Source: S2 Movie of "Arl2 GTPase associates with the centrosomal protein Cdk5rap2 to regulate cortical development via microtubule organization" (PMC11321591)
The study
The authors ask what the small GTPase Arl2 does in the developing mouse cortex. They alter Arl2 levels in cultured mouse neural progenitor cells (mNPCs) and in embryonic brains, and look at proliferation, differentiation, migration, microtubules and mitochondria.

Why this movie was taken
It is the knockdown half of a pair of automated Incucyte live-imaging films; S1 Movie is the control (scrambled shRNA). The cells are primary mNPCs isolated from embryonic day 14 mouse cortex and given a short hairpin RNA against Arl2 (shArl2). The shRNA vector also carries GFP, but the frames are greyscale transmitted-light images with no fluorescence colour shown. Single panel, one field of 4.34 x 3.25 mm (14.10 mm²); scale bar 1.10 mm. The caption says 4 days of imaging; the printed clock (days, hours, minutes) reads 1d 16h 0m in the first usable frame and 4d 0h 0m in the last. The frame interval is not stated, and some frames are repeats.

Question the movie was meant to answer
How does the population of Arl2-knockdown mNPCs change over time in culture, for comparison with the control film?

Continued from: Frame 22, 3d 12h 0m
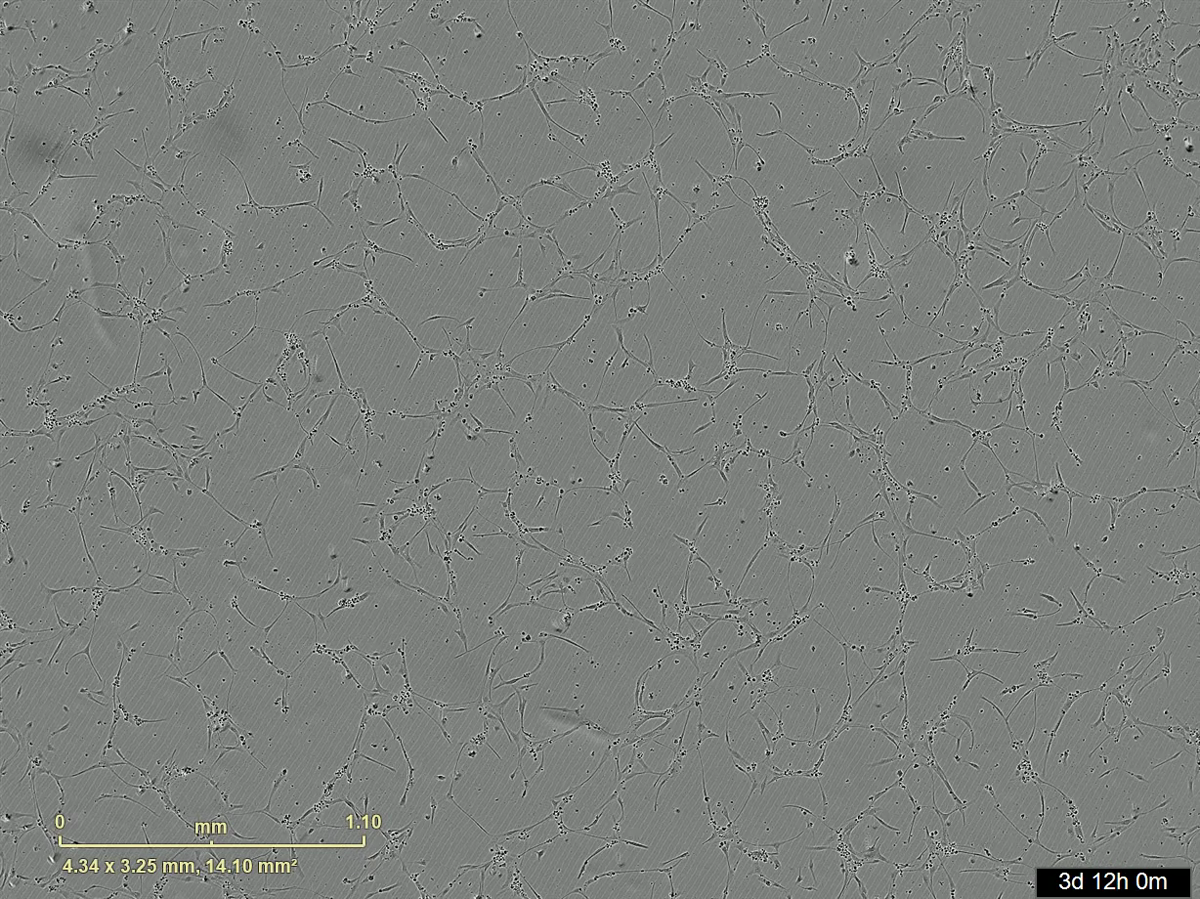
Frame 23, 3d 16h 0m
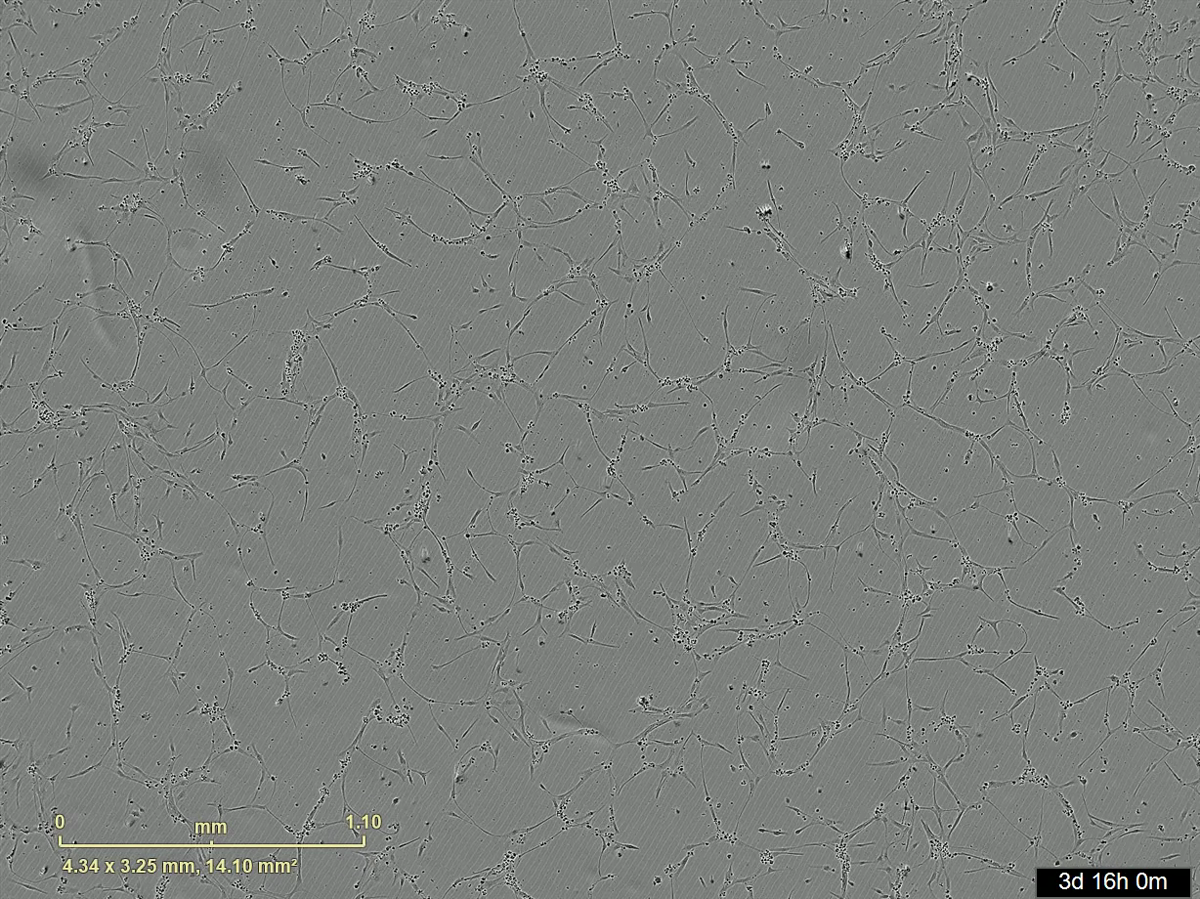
The progenitors' network goes on fragmenting into shorter pieces, with cells drawing together locally while long-range links fail. One beaded arch has come apart, its round bodies gathering into a clump at one end and a short row at the other. A chain once tied to its neighbours by a thin process now lies alone as a straight rod. Contraction between weakly anchored cells probably explains this, though loss of single linking cells would look similar.

Where a thick beaded cord has thinned, its beads are packed into a clump at one end and slender cells remain largely bare of them. The beads therefore probably ride on the attached cells rather than form the cord's structure. The small loop seen at 3d 12h has closed into a dense column again, so that opening was temporary.

Cell cover shows no gain and bare substrate persists, consistent with births failing to outpace losses. Many cells still hold long processes, so their cytoskeleton has not generally collapsed.

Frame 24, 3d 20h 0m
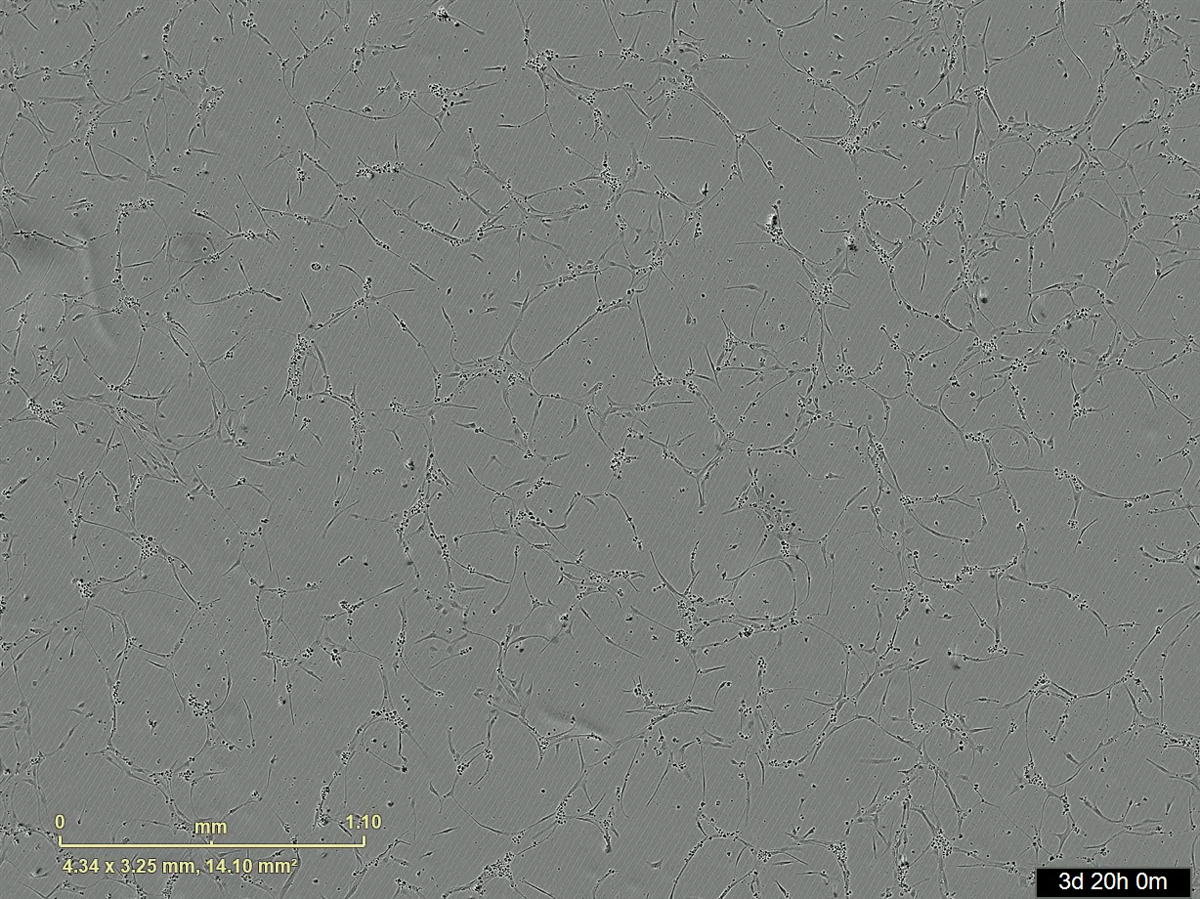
The progenitors keep trading links without expanding: cells break from one chain and join another within hours, so the fragmentation I described at 3d 16h is only part of a continuing turnover. A curved chain in the left of the field has split, its cells and beads now lying in separate short groups, and a beaded arch near the top has lost much of its far side. Elsewhere a beaded strand has drawn into a star-shaped group, with slender processes radiating from a central clump. Cells probably converge there by pulling on shared contacts.

The isolated rod has bent and now carries a side process, so its cells remain motile. The dense bead column barely changes while a nearby junction shifts about 50 µm toward it, suggesting firm local anchorage; whether its beads are living remains unclear.

Cell cover again shows no clear gain. Persistent long processes argue against general microtubule collapse, but leave slow division and balanced death equally possible.

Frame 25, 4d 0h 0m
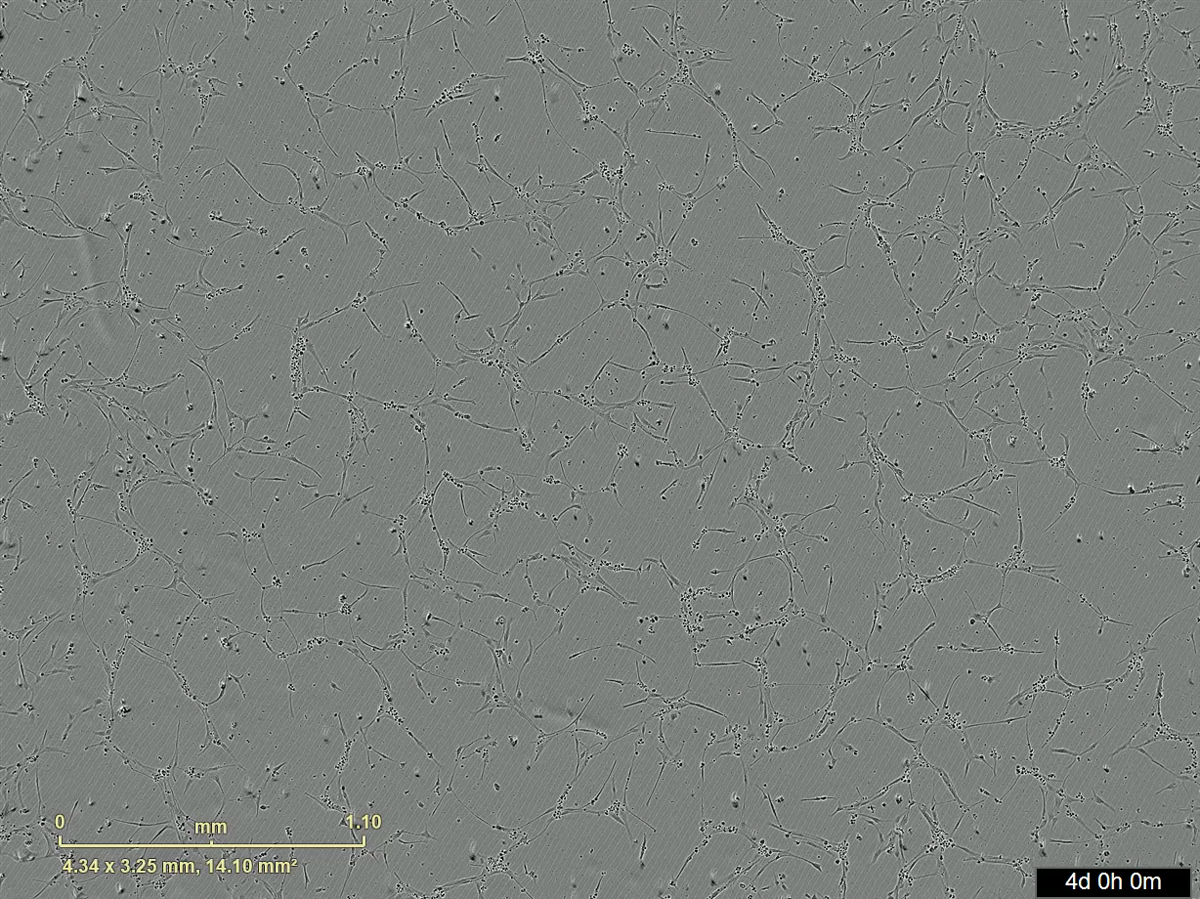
The progenitors end the film still remodelling, with no net expansion. A band of aligned slender cells at the left has loosened, its cells now strung into arcs around open gaps. Nearby, a beaded arch has lost its top and straightened into a short chain. Beside it, cells from the dense bead column's base have joined up into a cord reaching the next strand, where only a thin process spanned the gap. The column itself holds firm, so local anchorage lasts while links around it turn over.

Blurred bodies in the gaps have more than doubled since 3d 20h and now exceed the number at 2d 20h. The control ends with far fewer despite its much denser cells. They may be cells letting go, but that earlier rise faded, and no later frame can test this one.

Over 56 hours, knockdown cells begin and end covering about 19% of the substrate, while control cells nearly triple their cover, from about 22% to 61%, and pack into a dense sheet. Births here are therefore too few or offset by loss, and the difference goes with the Arl2 hairpin, though one field per condition cannot exclude an off-target effect. Retained processes would fit a defect in division or survival more than general microtubule failure.

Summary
Arl2-knockdown progenitors attach, extend long processes and pull on one another, so the culture behaves as a contractile mesh that is continually rebuilt without growing. At 1d 16h slender cells form a loose network covering about 19% of the substrate, and by 2d 12h they have rearranged with little gain. At 2d 20h the cells flatten and the mesh loosens, but control cells do the same at that time, so handling or focus is the likelier cause; the mesh reconnects by 3d 4h. From 3d 8h to 3d 16h the cells gather into fewer cords, fine links fail, and chains and star-shaped groups remain. Links keep breaking and forming until 4d 0h, when blurred, probably detached bodies are most numerous. Round bodies become increasingly clustered on cords and junctions, probably carried there by moving cells. Cover drops from about 20% at 3d 4h to 17–18% and ends near 19%. Persistent processes and motility argue against general microtubule collapse. In HeLa cells, ARL2 depletion lowered ATP and cell number while microtubule density stayed normal, without signs of apoptosis (PMC4050054), so division or survival could fail first here too, but that is inference.

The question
Largely yes. The knockdown population does not expand: cover is about 19% at both 1d 16h and 4d 0h, while the control film rises from about 22% to 61% and becomes a dense sheet. Both films gain similar cover over the first day (from about 13–15% to 20%), so the knockdown culture stalls after an initial rise, as expected if existing Arl2 must first run down. The 1d 16h, 3d 4h and 4d 0h frames beside their control counterparts show this best. Compaction can itself reduce cover, so cover is only a rough guide to cell number. Slow division, death balancing births, and neuronal differentiation cannot be separated at this magnification and interval. GFP is not shown, so untransduced cells may contribute. The control links the stall to the hairpin; one field each and no rescue leave field differences and off-target effects open.

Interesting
1. Progenitors pull into cords and clusters, most clearly from 3d 4h to 3d 16h, while control gaps close. Control cells also form cords early, when sparse, so cording may be a low-density behaviour that control cells outgrow. The coarsening is fairly certain, its cause is not. Test with myosin inhibition, N-cadherin blocking and denser laminin, in both conditions at matched density.

2. Round bodies cluster on cords and junctions, roughly doubling in clumps while their total changes little, and one dense column holds its place from 3d 16h to 4d 0h. Blurred bodies rise at 2d 20h and again at 4d 0h, without a comparable rise in the control. They could be dying cells, young neurons or small daughters. Clustering is clear; identity is unknown. Test with live caspase-3/7 and membrane-integrity dyes, then TUJ1, SOX2 and phospho-histone H3 staining.

3. Long processes persist while cover stays flat, so division or survival may be more sensitive to Arl2 loss than interphase shape. The paper's S3 Movie fits: a control cell builds a spindle and divides, while the marked cell in the knockdown panel rounds up and stays rounded far longer, with no bipolar spindle in the frames examined. That is one cell per condition, so confidence is moderate at best. Test by tracking GFP-positive cells every few minutes with tubulin and DNA labels, scoring mitotic duration and death, measuring Arl2, and rescuing with hairpin-resistant Arl2.

